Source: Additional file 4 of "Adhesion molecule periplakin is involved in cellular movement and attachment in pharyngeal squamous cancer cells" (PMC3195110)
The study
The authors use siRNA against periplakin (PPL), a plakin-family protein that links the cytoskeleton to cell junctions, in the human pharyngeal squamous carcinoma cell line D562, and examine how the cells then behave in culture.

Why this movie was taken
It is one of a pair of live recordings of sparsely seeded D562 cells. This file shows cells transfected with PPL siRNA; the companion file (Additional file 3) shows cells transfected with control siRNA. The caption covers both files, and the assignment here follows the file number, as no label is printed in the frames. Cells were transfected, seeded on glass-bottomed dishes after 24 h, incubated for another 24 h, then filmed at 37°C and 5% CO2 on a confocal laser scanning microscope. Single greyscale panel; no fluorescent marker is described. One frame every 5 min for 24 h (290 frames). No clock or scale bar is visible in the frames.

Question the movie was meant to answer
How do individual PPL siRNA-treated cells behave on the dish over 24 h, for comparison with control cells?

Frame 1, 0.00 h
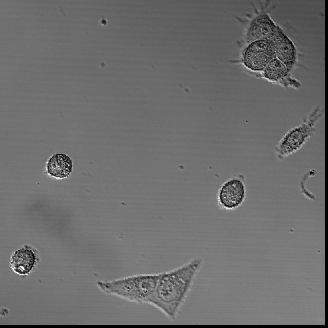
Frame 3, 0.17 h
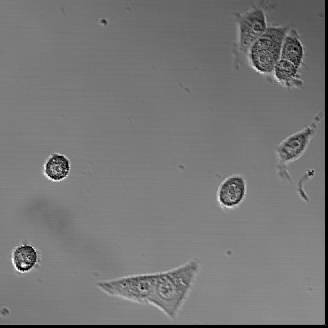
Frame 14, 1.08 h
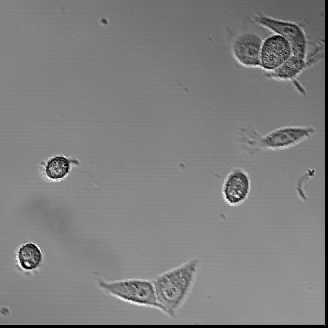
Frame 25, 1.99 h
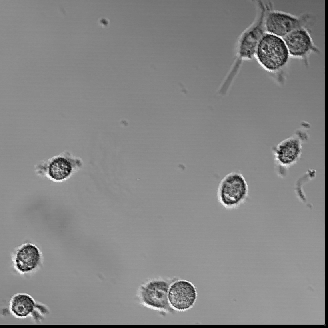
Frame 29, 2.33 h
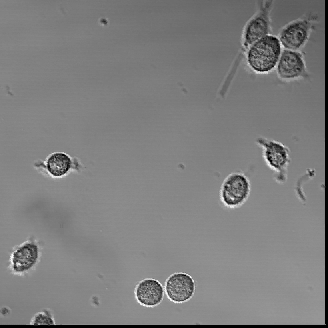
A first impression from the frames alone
Daughters seem to inherit the mother's spreading state through mitosis. Seen: the two spread mothers of the original couple give daughters that begin to flatten within roughly 1-3 h of division. The poorly spread far cell gives daughters that stay mostly round until about 9.5-10 h. The lone cell that stayed round for 12 h gives daughters still unspread 10.5 h after birth. Inference: a lasting difference (integrin or matrix level, knockdown dose, local glass coating, retained footprint) may pass to daughters, so mitosis does not reset adhesion. The lineages are few, and the spread daughters also had neighbours.

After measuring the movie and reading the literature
One couple's daughters refill its footprint; inheritance unsupported
At one of three sites, two flat cancer cells rounded up, divided, and their four daughters flattened back onto nearly the same triangular patch of glass, while the other two families gave no support to the idea that daughters inherit how well their mother spread.

What is missing comes first. Inheritance of spreading needs many mothers and daughters on uniform glass; this movie offers four divisions at three sites, and the control movie no division I could follow. Neither an inheritance law nor a periplakin effect can be tested, and no marker shows the cause of anything below.

The first reader's timings hold at two of three sites. The couple's flat mothers (1836 px2 each) gave four daughters that flattened from under 1 h to nearly 3 h after division. The lone cell's daughters were still unspread 10 h after birth, though their boundary is sometimes unclear. The far cell's daughters did not wait until 9.5-10 h: their area rose from about 3 h after birth and they were spindle-shaped at 8.1 h.

Measured areas do not support inheritance. In the first hours daughters do resemble their mothers, which favours the first reader. But the far and lone mothers were alike (1228 and 1323 px2) and their daughters diverged. Far daughters outgrew their mother and overtook the couple's by 10.3 h (1222 against 1136 px2). Couple sisters differed about threefold in timing. One undivided round cell flattened within about 15 min of being touched by a neighbour, so spreading state can change without mitosis. Touching sisters at the other two sites did not flatten quickly, so contact alone is not enough.

At one site of three, place persisted. The couple's outline disappeared while both cells were round for about 50 min and was then rebuilt. Overlap rose from 0.50 to 0.73-0.77, better than all 120 random placements at every tested frame from f60 to f127. Corners returned to within about 10 px, the lowest cut by the frame edge. Against this, the left corner withdrew near f139-151 and overlap fell to 0.59-0.63, barely above chance; later the pair outgrew the outline by up to 44%; the far pair left its mother's outline (0.31-0.34); and the lone pair hardly moved, so it tells nothing. No fibre is visible at the upper-right corner. Retraction fibres, residual adhesions, matrix or good glass are all inference.

Footprint refilling is known and quantified in PMC7614879; gradual re-spreading in G1, and cycling without spreading, in PMC3535415. The source paper uses this movie for migration (Figure 4); Figures 2 and 3 and Additional file 5 do not treat re-spreading.

Verdict: an ordinary, single-site example of footprint refilling, and an unsupported claim of inherited adhesion.

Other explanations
1) Inherited adhesion level or siRNA dose (first reader), about 8%. For: couple's daughters spread first, and at all three sites the first hours after birth resemble the mother (flat mothers fast, poorly spread mothers slow). Against: far and lone mothers have overlapping areas but daughters diverge; far daughters exceed their mother and match the couple's by +19 h (1358 and 1326 px2); sisters differ.
2) Fixed patchy glass without any footprint, about 12%. For: couple's and lone cell's places stay good and bad for 24 h. Against: spreading at the far site changes with time. Not separable from footprint without a second cell landing there.
3) Neighbour contact alone, about 10%. For: 1 of 1 single round cell, unspread for over 5 h, flattened within about 10-15 min (f62-64) of a spindle cell touching it, with no division. Against: 2 of 2 other sister pairs (far, lone) touch each other and do not flatten quickly.
4) Chance, about 5% for the couple's outline; for the between-lineage pattern it cannot be excluded with three sites.
5) Artefact (drift, splice, repeat): none found.

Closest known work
Nearest opened: PMC7614879 (passages). It states that daughters take up the mother's footprint guided by adhesions and retraction fibres that persist in mitosis, and measures it by Jaccard overlap in MCF10A; oncogenic Ras disrupts it. Same: refilling after rounding. Differs: one PPL-siRNA D562 couple, no fibres visible. What is left as new: nothing beyond one more cell line. It cites Mali, Wirtz and Searson 2010 (HeLa), which was not found in the search and not opened.
PMC3535415 (passages opened): N2A/CHO cells spread gradually through G1 and can cycle without spreading; no lineage comparison.
PMC10104879 (abstract only): integrins in mitosis weaken matrix and strengthen cell-cell adhesion.
PMC6418128 (abstract only): sister cells correlate in transcription, not adhesion.
No paper on mother-daughter correlation of spreading appeared in checks.

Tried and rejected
Drift, duplicates, splices (none). Visible retraction fibres during rounding (small flecks only). Footprint refilling as a general rule: not shown at the far site (IoU 0.31-0.34) and uninformative at the lone site. The first rotation-only null was replaced by a stricter one, which the couple passes at f60-127 but only marginally at f139-151. Control lineages: none followable. Searches for heritable spreading: nothing direct.

